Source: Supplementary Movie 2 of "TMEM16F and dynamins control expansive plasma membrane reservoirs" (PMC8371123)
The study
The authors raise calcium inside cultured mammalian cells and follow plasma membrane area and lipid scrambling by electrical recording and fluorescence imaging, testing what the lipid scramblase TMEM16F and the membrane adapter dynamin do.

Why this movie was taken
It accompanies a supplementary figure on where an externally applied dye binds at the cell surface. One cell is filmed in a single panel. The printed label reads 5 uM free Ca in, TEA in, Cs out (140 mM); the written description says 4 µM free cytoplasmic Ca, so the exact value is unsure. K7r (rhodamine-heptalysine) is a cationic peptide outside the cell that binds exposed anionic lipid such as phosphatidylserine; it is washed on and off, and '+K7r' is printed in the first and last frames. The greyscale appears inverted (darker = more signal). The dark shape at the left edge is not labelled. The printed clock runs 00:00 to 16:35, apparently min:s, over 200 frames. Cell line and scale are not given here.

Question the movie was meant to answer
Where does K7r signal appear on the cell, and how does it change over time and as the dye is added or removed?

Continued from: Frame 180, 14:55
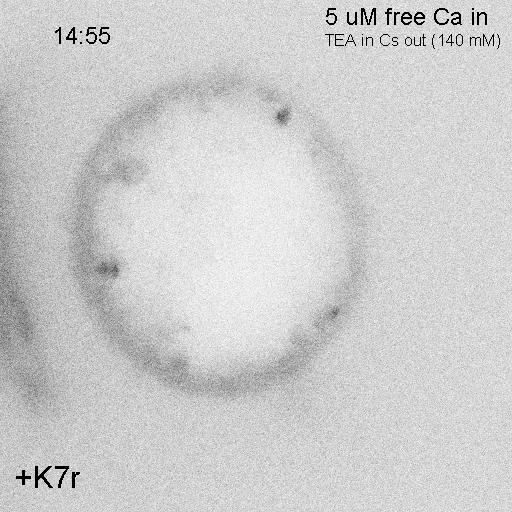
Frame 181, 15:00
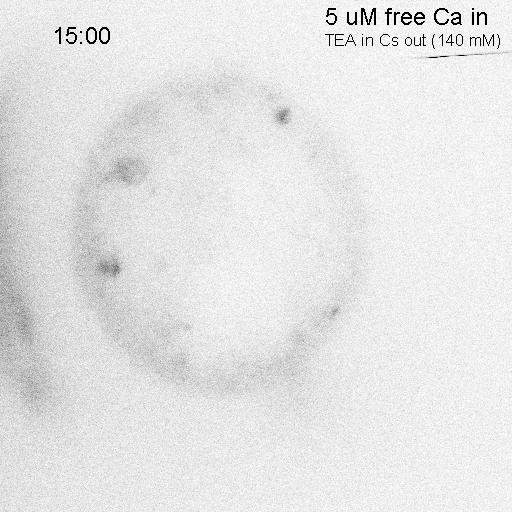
The plasma membrane releases only part of its K7r within 5 s as most of the peptide leaves the bath. Free dye falls by about 70% but does not wash out: unlike after earlier removals, the fluid stays well above its dye-free level although the label has gone. The rim loses only about a third to a half of its excess over the same step, so it now holds more peptide for the dye around it than it did at 14:55. That could be slow release still under way or stronger binding, and a single frame cannot separate them. Much of the surface binding is readily reversible even after 15 min, which reports accessible sites but cannot by itself separate phosphatidylserine from other negative charge.

The discrete sites again lag behind the rim: the upper far spot and the holdout keep most of their signal, while the small lower far-side spot weakens. Slow release from narrow pockets or tighter binding still fits, and 5 s with dye still present is too short to call any of them sealed.

The round patch on the near side persists and shows a clearer outline, with a faint extension toward the rim. It barely responds to the drop in free dye, so it may be an internal compartment or a deep infolding, though the lower background also makes it easier to see.

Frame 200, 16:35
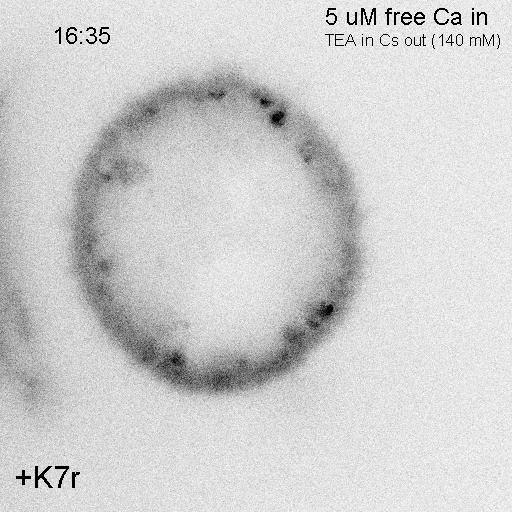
The cell ends the movie with its strongest surface labelling so far, so its outer face now offers K7r far more binding sites than at the start. The rim begins to rise before the label returns, but the bath never lost all its dye: it creeps up from 15:00, climbs until about 15:35 and is then nearly steady. From then to 16:35 the rim still gains about half as much again around the whole circumference, and for the dye present it binds roughly ten times more than at 09:10. That gain suggests anionic lipid is still accumulating outside, probably through TMEM16F. Its lateness fits other whole-cell recordings, where the channel needs about 20 min to activate fully at 3.8 µM calcium (PMC8395294). Slow dye binding or a changed focal plane could contribute. My repeated view that the scramblase stays mostly closed is now less secure.

The interior no longer shows clear exclusion: it gains signal steadily and by 16:35 is brighter than the bath. Glow from labelled membrane above and below the focal plane probably contributes, but the gain exceeds what an equally bright rim brought earlier, so slow entry of K7r is possible.

Sites just inside the rim load in place: the upper far pair, a lower far-side row near the former largest spot, and a lower near-side cluster. Their return favours recurring membrane infoldings over complete flattening, although adherent particles are not excluded. The holdout fades by 15:15 and refills only weakly, so its binding capacity or bath access has probably fallen, unless it left focus. The round patch shows no matching gain, consistent with an internal compartment.

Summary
Micromolar internal calcium should open TMEM16F, letting phosphatidylserine reach the outer leaflet, where cationic K7r can bind. The cell did not show this at once. Through 09:10 its rim bound little peptide and its interior stayed dimmer than the labelled bath, so the membrane excluded dye. The rim grew clearer from 05:20 to 09:10, but free dye doubled too, and except on the near side the rim gained little beyond that. It then largely cleared within seconds of washout (09:20).

From 10:20 to 11:25 the rim strengthened four- to sevenfold at nearly constant free dye, and discrete sites loaded just inside it. Many emptied over tens of seconds after the 11:50 washout, and several refilled within 5 s when dye returned at 13:45. This favours pockets still open to the bath. Individual sites then flared and faded in continuous dye while the rim weakened, so binding or access changes. The rim was strongest at 16:35, with about ten times more binding for the dye present than at 09:10. Rising anionic lipid exposure, probably through TMEM16F, explains this best, but calcium, scramblase activity and lipid identity were not measured, and the focal plane or cell size changed. By 16:35 the interior outshone the bath, so late dye entry cannot be excluded.

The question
The movie answers this partly. K7r binds in two places: a rim around the whole plasma membrane and discrete sites at or just inside it. The interior stays dimmer than the labelled bath until about 15:00, then gains signal. Rim binding is barely detectable at 00:00, remains weak up to 09:10, rises sharply to 11:45, returns somewhat lower at 13:45, declines to 14:55, and ends strongest at 16:35. It falls within seconds of dye removal (09:20, 11:50 to 11:55); at 15:00 the dye was only partly removed and the rim only partly paled. The discrete sites release more slowly, and many refill near their old positions (11:55 to 12:20, 13:45). A few spots outlast particular washouts, such as the near-side holdout at 13:15. Reversal on washout argues against sealed endocytic vesicles for most sites, but the movie cannot show whether they are invaginations or adherent particles, or which lipid binds K7r.

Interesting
1. Discrete sites release K7r more slowly than the rim, yet several refill within 5 s. Tight or dense binding in surface-connected pockets fits better than narrow necks alone. Confidence is moderate. Adding a large inert dye and a membrane-impermeant quencher, with capacitance recording, would test access.

2. Sites flare and fade one after another from 13:45 to 14:55 while dye remains. Pockets may open and flatten, or anionic lipid may cluster briefly and spread sideways, although the rim did not brighten as spreading predicts. Confidence is low to moderate because focus moved. Rapid z-stacks with a membrane dye and labelled dynamin, with and without dynamin inhibition, would separate these.

3. Strong rim labelling takes more than 10 min despite the stated high calcium. Slow TMEM16F activation is the leading explanation: in other whole-cell recordings its current needed about 20 min at 3.8 µM calcium, and channels without such a lag argued against slow calcium diffusion (PMC8395294). The ions or repeated K7r exposure may also matter. Confidence is moderate for the delay, low to moderate for its cause. A calcium indicator, lactadherin C2, TMEM16F-null cells, swapped ions and a single late K7r exposure would help.

